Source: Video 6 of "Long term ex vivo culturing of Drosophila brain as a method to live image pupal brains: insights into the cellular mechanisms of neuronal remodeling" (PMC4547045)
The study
The authors dissect brains from Drosophila pupae, keep them in culture medium containing the steroid hormone 20-hydroxyecdysone, and film mushroom body γ neurons during metamorphosis, which cannot be imaged inside the intact pupa.

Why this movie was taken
It is part of a test of red fluorescent proteins for imaging together with GFP on a two-photon microscope. 201Y-Gal4 drives two membrane markers in the same γ neurons: mCD8-RFP (red, left panel) and mCD8-GFP (green, right panel). Both panels show the same field. No other treatment is described. Frames are z-stack projections. The opening card reads: dissection at 6.5 h after puparium formation, imaged for 16 h, one z-stack every 10 min. The matching figure legend instead says 7 h and 17 h, and the printed clock (time in culture) ends at 17:10. No scale bar is visible in the frames supplied.

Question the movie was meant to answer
How do the labelled neurons appear in each colour over time in culture, and how do the red and green signals compare?

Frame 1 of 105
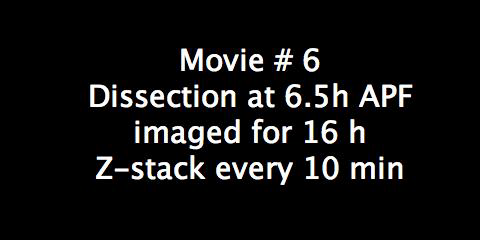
The γ neurons of the mushroom body, the fly's olfactory learning centre, are about to be followed during metamorphic remodelling. Each larval γ neuron has a cell body in the posterior cortex, dendrites in the calyx and an axon that runs down the peduncle and splits into a dorsal and a medial branch. In intact pupae, ecdysone acting through the receptor EcR-B1 makes these neurons prune their dendrites and both axon branches, mostly between about 6 and 18 h after puparium formation (APF). Glia clear the debris, and an adult medial branch regrows later. The 20-hydroxyecdysone in the medium replaces the hormone the explanted brain no longer receives.

201Y-Gal4 drives mCD8-RFP and mCD8-GFP in the same neurons, so both should outline the same membranes. Differences between them would probably reflect the fluorophores: brightness, maturation, bleaching, or RFP's frequently greater persistence in acidic endosomes and lysosomes.

No tissue is visible yet; the card gives only dissection at 6.5 h APF, 16 h of imaging and a stack every 10 min. From that stage, the neurons should be at or just before the onset of pruning, with axon lobes probably still largely intact. Whether they prune in culture remains to be seen.

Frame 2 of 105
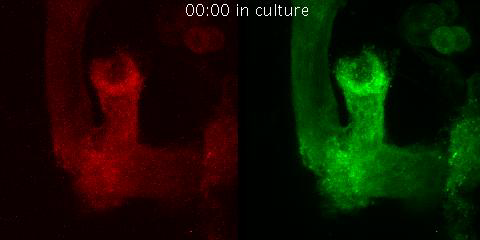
At the start of culture, the γ neurons still have both larval axon branches, so pruning has not yet removed the lobes. Their bundled axons probably descend through the peduncle, the long smooth tract on the lateral side. They meet at the branching region, where one set of branches rises into the short dorsal lobe and the other runs toward the midline as a smooth, dim medial lobe. A brighter, grainy mass at the midline abuts this lobe; its abrupt change in texture suggests other 201Y-positive neurons rather than the γ axons' own ending.

The dorsal tip has a bright rim around a dim core. Axons of other Kenyon cells that 201Y does not label could fill it, or a glial cell: in fixed brains at 6 h APF, an astrocyte can sit on this tip and send processes into round gaps (PMC7988174). The dorsal tip and branching region look grainy while the peduncle is smooth. This could reflect terminal boutons or early membrane blebbing, and one time point cannot separate them. The few round cell bodies dorsomedially are probably other 201Y-positive neurons.

mCD8-RFP and mCD8-GFP outline the same structures, but GFP appears brighter and shows the puncta more clearly. Display settings may contribute to that difference.

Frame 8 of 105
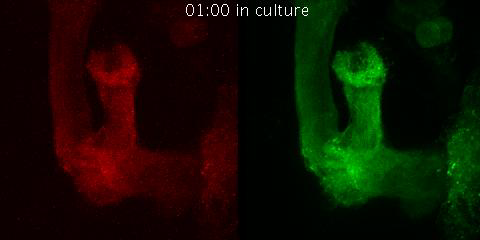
The γ neurons keep both larval axon branches through this first hour, but the dorsal lobe changes shape: its tip moves away from the branching region, so the shaft lengthens by about a quarter and narrows slightly. The dorsomedial cell bodies move dorsally too, so this probably reflects stretching or tilting of the tissue, not axon growth. Puncta stay concentrated at the dorsal tip and branching region and do not spread along the shaft, where lengthwise axon bundles now stand out more clearly. That modestly favours boutons over advancing blebbing, though slow early fragmentation could look similar.

At the base of the dorsal tip, a narrow dim band increasingly separates the grainy rim from the shaft, and a small dark gap appears on the tip's medial edge by about 30 to 40 min. Glial processes are known to enter the lobes at this stage (PMC3897647), but these are unlabelled here, and local axon rearrangement or a change in depth could also explain it.

mCD8-RFP and mCD8-GFP still agree. The dorsal lobe, dorsomedial cell bodies and medial branch dim in both while the peduncle holds its signal, so tissue shifting within the stack probably contributes alongside any bleaching.

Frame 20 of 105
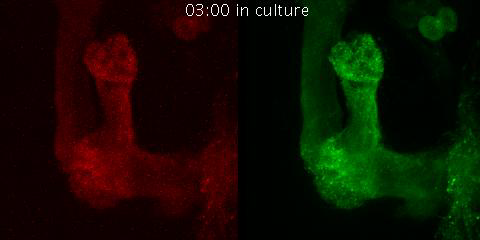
The γ axons are reorganising at the end of the dorsal lobe, while both branches remain continuous. The tip's single dim core fills in over the first hour of this interval. By 2:40 to 3:00 the tip is instead a lobed cap with several small round unlabelled pockets, each smaller than the nearby cell bodies. A core of unlabelled axons, suggested earlier, should have been steadier, so it now explains this region less well.

The pockets appear in both mCD8-RFP and mCD8-GFP, so they are real gaps in labelled membrane. In fixed brains at about this stage, round gaps in the dorsal and medial lobes are filled by astrocyte processes (PMC3897647), which makes glia a good candidate. Spaces left by vanished varicosities or a shift in depth could also contribute, since no glia are labelled here and the dorsomedial cell bodies also sharpen.

The line between cap and shaft becomes crisper. The shaft goes on lengthening, now about 40% longer than at the start, and narrows as it does so; it keeps its lengthwise bundles but looks slightly grainier at 3:00, possibly early blebbing but not yet fragmentation. The medial branch persists. RFP remains dimmer and resolves fewer puncta.

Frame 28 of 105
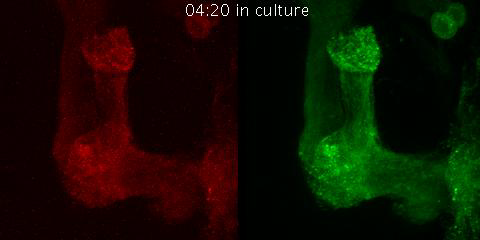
The γ axons keep remodelling the dorsal ending, but neither branch has broken by 4:20, about 11 h APF if development keeps pace in culture. The rounded subdivisions of the cap gradually blur, and the large unlabelled pockets give way to a denser, finely granular texture with only small gaps. Pockets that close within about an hour were probably not fixed columns of unlabelled axons. Shifting glial processes or rearranging axon endings fit better, though a change in depth could also hide them.

Below the sharp cap border, the shaft still carries continuous lengthwise bundles. It continues to lengthen and looks slimmer and dimmer, most clearly on its lateral side by 4:10 to 4:20. Stretching or tilting would thin its image, so early axon loss is not yet needed to explain this. Its graininess has not progressed, weakening my suggestion of early blebbing there.

The medial branch remains continuous and is at its clearest near 3:40, when most of the field brightens together, probably through a shift in depth. It ends bluntly beside the grainy midline mass, which supports reading that mass as a separate structure.

mCD8-RFP reports the same cap and border as mCD8-GFP, with fainter bundles and puncta, and shows no obvious extra persistent spots.

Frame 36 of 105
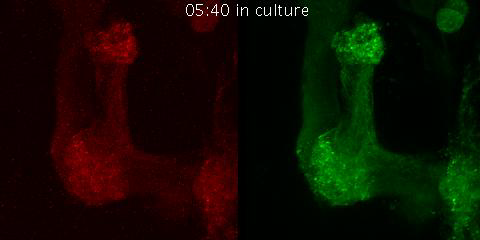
The γ axons may now be starting to lose membrane, most clearly in the medial branch, while both branches still connect to the branching region. The medial branch loses about 40% of its displayed GFP brightness by 5:40, whereas the branching region and the midline mass on either side lose less than a tenth. A depth shift or bleaching of the whole field would not spare both neighbours, so local loss of labelled axons becomes likelier, although the branch may lie deeper than they do. No clear break is visible.

In the dorsal cap, unlabelled pockets reopen from about 4:50, first on its lateral side. By 5:40 the cap is smaller, with a ragged, dimmer lateral part and coarser clumps elsewhere, so the dense texture at 4:20 was a passing state. Local axon loss or glial infiltration could each open such gaps.

The shaft's lateral bundles thin to a wispy strand, separated from the continuous medial bundles by a dim strip. The shaft also lengthens further, but even stretching would not thin one side alone, so this strengthens the case for uneven axon thinning; rotation remains possible. At about 12 h APF, if culture keeps pace, early pruning would be plausible. mCD8-RFP confirms the cap's pockets but resolves the thin strand poorly.

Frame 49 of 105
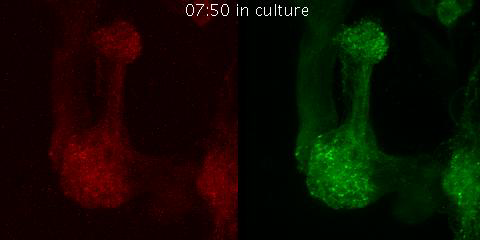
The γ axons in the dorsal shaft are thinning out unevenly, and this now looks more like the start of pruning than a rotation of the brain. From 5:40 to 7:50 the medial bundle narrows to a slim, continuous cord, losing about a fifth of its width while the shaft lengthens by less than a tenth, so stretching cannot account for all of it. The lateral strand turns into a dotted, wispy trail that hangs below the cap and fades before reaching the branching region. Beading and loss of continuity would fit local fragmentation, known from other work to follow microtubule breakdown in pruning γ axons. In another movie of this study, where only a few γ axons are labelled, a dorsal axon breaks just above the branching region and its distal piece persists for hours. Here individual axons are not resolved, so breakage is not proven.

The cap's large pockets close again, leaving a rounder, finely granular ending with a frayed lateral corner, yet its total signal falls by roughly a quarter. Puncta spread more evenly through the branching region, and a small unlabelled gap appears near the shaft's base from about 6:50, possibly a glial process. The medial branch is fainter still but traceable, while its neighbours stay bright.

mCD8-RFP shows the same thinning and, faintly, the lateral strand, without extra bright debris.

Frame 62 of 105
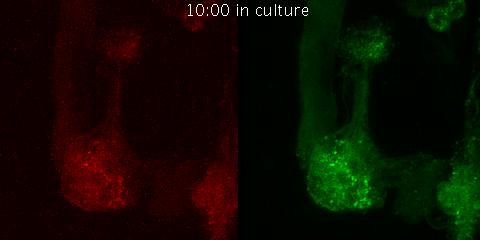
The γ axons are now losing labelled membrane from the dorsal ending, the strongest sign of pruning so far. From about 8:30 the cap hollows from its far side, leaving a crescent at its base by 8:50 to 9:20, then becomes a loose, dim scatter of puncta by 10:00, with less than half its signal at 7:50. Earlier pockets closed within about an hour, whereas this loss progresses. Local fragmentation with clearance by unlabelled glia would explain it; a change in depth may contribute.

The lateral trail shrinks to a small clump beneath the cap and a fine filament reaching toward the base, while the medial cord stays thin but continuous. In the branching region, puncta coarsen and cluster between dimmer patches, perhaps as swollen axon pieces or engulfed debris. The peduncle stays smooth, consistent with pruning that spares the proximal axon. The medial branch is very faint, with no clear break.

The dorsomedial cell bodies change from an even outline to coarse bright puncta from about 9:30. Their markers are probably gathering in endosomes or other internal compartments, through remodelling or stress in culture.

mCD8-RFP and mCD8-GFP fall together in the cap, so neither marker outlasts the other in dying membrane there.

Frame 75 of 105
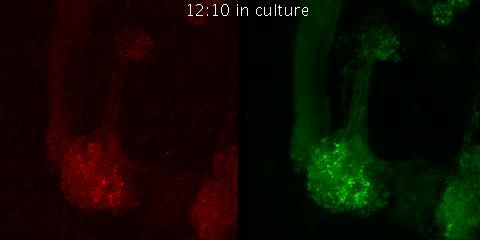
The γ axons keep losing labelled membrane in both branches. The dorsal cap loses roughly 40% of its remaining signal and becomes a small, dim scatter of puncta, while the medial branch fades to a haze with no traceable bundles, suggesting advanced loss there, although shifting structures at the midline show that depth still changes.

The main cord of the dorsal shaft remains continuous, and its fine strands splay into the branching region, some on the lateral side. They feed this cord; the lateral trail is a separate clump and filament whose lower end is now hard to follow, so it may have lost its connection. At nominally 18 to 19 h APF, pruning in intact pupae is essentially complete (PMC3897647), and in another brain filmed for this study the dorsal shaft was gone by about 12:30 in culture. The surviving cord therefore suggests delayed or incomplete pruning in this explant. α/β axons are less likely, because they begin to extend only near 24 h APF (PMC3897647).

In the branching region, coarse puncta ring an unlabelled pocket that persists from about 11:10, possibly infiltrating glia, and a dim granular bulge shows at the lower medial corner by 11:40. The dorsomedial cell bodies become still more punctate. mCD8-RFP confirms the pocket but shows the shaft only weakly. The RFP-to-GFP balance is unchanged in the peduncle and branching region, so general RFP bleaching is a poor explanation.

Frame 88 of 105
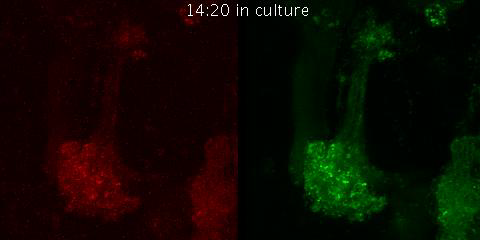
A severed remnant of the dorsal branch now becomes visible, while the main cord of γ axons stays continuous. By about 13:40 the lateral filament hangs from a bright knot below the cap and ends freely, well above the branching region. An axon piece cut off from its parent would look like this, as in the few-axon movie from this study, although thin links could be too dim to see. The last haze of the medial branch largely disappears.

In the branching region the unlabelled pocket closes by about 13:10, so infiltrating glia there look less certain, but the puncta remain coarse and bright. The dim bulge at its lower medial corner becomes a short, blunt granular lobe by about 12:30, then holds nearly steady. It could be a stump of the medial branch or tissue turning into view. Regrowth seems premature at nominally 20 to 21 h APF, and nothing here shows elongating axons.

The dorsal cap stops fading near 13:10 and begins to brighten. A small clump separates below it by 13:40, and another punctate cell body enters view laterally. Meanwhile the peduncle loses nearly half its signal in both markers while the branching region stays bright. Uniform bleaching cannot explain these opposite changes; a tilt or depth shift probably contributes. mCD8-RFP shows the clump and lobe but only weakly the shaft.

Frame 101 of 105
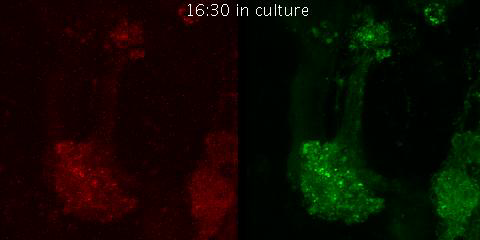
The γ neurons have largely settled: pruning, if still under way, is now slow, and no regrowth is visible. The blunt medial lobe holds its length through 16:30, nominally about 23 h APF, which supports a stump or tissue turned into view over an extending branch. In the branching region, a row of bright puncta persists, and puncta stand out as much as before or slightly more while the region as a whole dims by about a sixth, so the labelled membrane there stays clumped.

The dorsal shaft dims by about a fifth and looks more dotted, yet remains continuous. This could be slow loss of late-pruning γ axons, bleaching or depth. The detached lateral remnant keeps its upper knot and now ends in a small bead, consistent with a severed axon piece that is being cleared slowly, if at all.

The scattered dorsal ending brightens markedly, to more than twice its low point near 13:10. Its outline does not extend, and the nearby punctate cell body also becomes clearer laterally, so a depth shift or packing of marker into compact puncta is likelier than renewed growth. The clump beneath it keeps its place, making debris awaiting prompt clearance less likely.

In the mass near the midline, a small unlabelled pocket emerges late in both markers, probably a cell or glial process. mCD8-RFP barely reports the shaft now, while mCD8-GFP still resolves it.

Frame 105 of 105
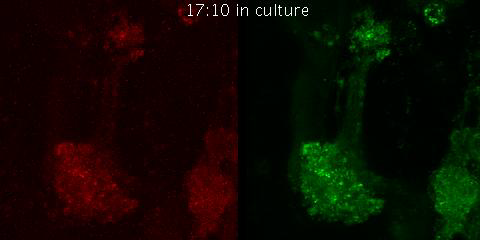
The γ neurons show little change in these last 40 minutes. The branching region keeps its row of bright puncta and its blunt medial lobe, the dotted dorsal shaft stays continuous up to the scattered ending, and the detached lateral remnant persists. The unlabelled pocket in the midline mass persists in both markers, so it is probably a real cell or process rather than flicker.

At nominally about 24 h APF, intact pupae would have finished pruning and be near the start of medial regrowth; neither complete loss nor regrowth is shown here. The medial branch's disappearance, the dorsal shaft's thinning and the severed lateral piece fit pruning in culture, but depth shifts and the surviving shaft leave its extent unresolved. Delayed γ axons are the likeliest content of that shaft. 201Y labels α/β core axons in adults (PMC7988174), but α/β axons begin to extend only at about this stage (PMC3897647), and this cord has been present throughout.

mCD8-RFP reports the same large structures as mCD8-GFP throughout, without obvious extra persistent debris, but leaves thin axon bundles near background. The RFP-to-GFP balance in the branching region and peduncle is about the same as at the start, so faster RFP bleaching is unlikely to be the main cause; weaker signal over a higher background, and loss of faint detail in the movie file, fit better.

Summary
Each larval γ neuron sends its axon down the peduncle and splits it into dorsal and medial branches. In intact pupae, ecdysone makes these neurons prune both branches while sparing the proximal axon, and glia clear the debris. Here both branches were present when filming began and still continuous at 3:00 in culture, when small unlabelled pockets came and went in the dorsal ending. By 7:50 the dorsal shaft had become almost twice as long in projection, probably because the tissue stretched or tilted, and had narrowed to a slim cord with a wispy lateral trail. From about 4:20 to 7:50 the medial branch lost more than half its brightness while its neighbours stayed bright. From about 8:30 the dorsal ending hollowed out, and by 12:10 it was a sparse scatter of puncta, with no medial bundles traceable. By 13:40 the lateral trail was a free-ended remnant. Change then slowed, although the dorsal ending brightened again after 13:10, probably through depth or compaction of the marker. At 17:10, nominally about 24 h APF, a thin dorsal shaft remained and no regrowth was visible. This fits partial or delayed pruning, but depth shifts prevent a firm measure of its extent.

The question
The movie answers this partly. mCD8-RFP and mCD8-GFP outline the same peduncle, dorsal shaft, dorsal ending and branching region (3:00, 7:50), as expected for two membrane markers in the same neurons. Both follow the ending's shrinkage and the medial branch's fading (12:10). RFP is dimmer from the start, about 0.7 to 0.8 of GFP as displayed, and sits on a higher background. That ratio hardly changes in the branching region or peduncle through 17:10, so RFP does not bleach noticeably faster than GFP there. Only the thin shaft loses RFP disproportionately (from about 0.7 to 0.5), probably because faint detail sinks into background and file compression. RFP does not visibly outlast GFP in puncta or debris. It therefore reports gross shape for the whole session but is poorer for fine axons. Expression, detection and display settings cannot be separated, because intensities are not calibrated.

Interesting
1. The dorsal shaft outlasts most of its ending, although another brain in this study lost its shaft by about 12:30 in culture. Late-pruning γ axons are the likeliest explanation; 201Y-positive α/β axons should only begin extending near 24 h APF (PMC3897647). Single-cell γ clones, or EcR-B1 and Fasciclin II staining after culture, would test this.

2. Unlabelled pockets open and close within about an hour in the dorsal ending, before its lasting loss. They are real gaps in both markers. Astrocyte processes fill similar round gaps in fixed brains at 6 h APF (PMC3897647, PMC7988174), which makes glia a good candidate, but none are labelled here. Labelling glia with a second binary system while filming γ axons would test this.

3. The dorsomedial cell bodies, evenly outlined at first, fill with coarse puncta from about 9:30 in both markers. This could be membrane marker gathering in endosomes, lysosomes or autophagic compartments, or stress in culture. RFP shows no extra gain there, so the puncta alone do not identify acidic compartments. A lysosomal marker and a viability dye in the same cells would distinguish these.

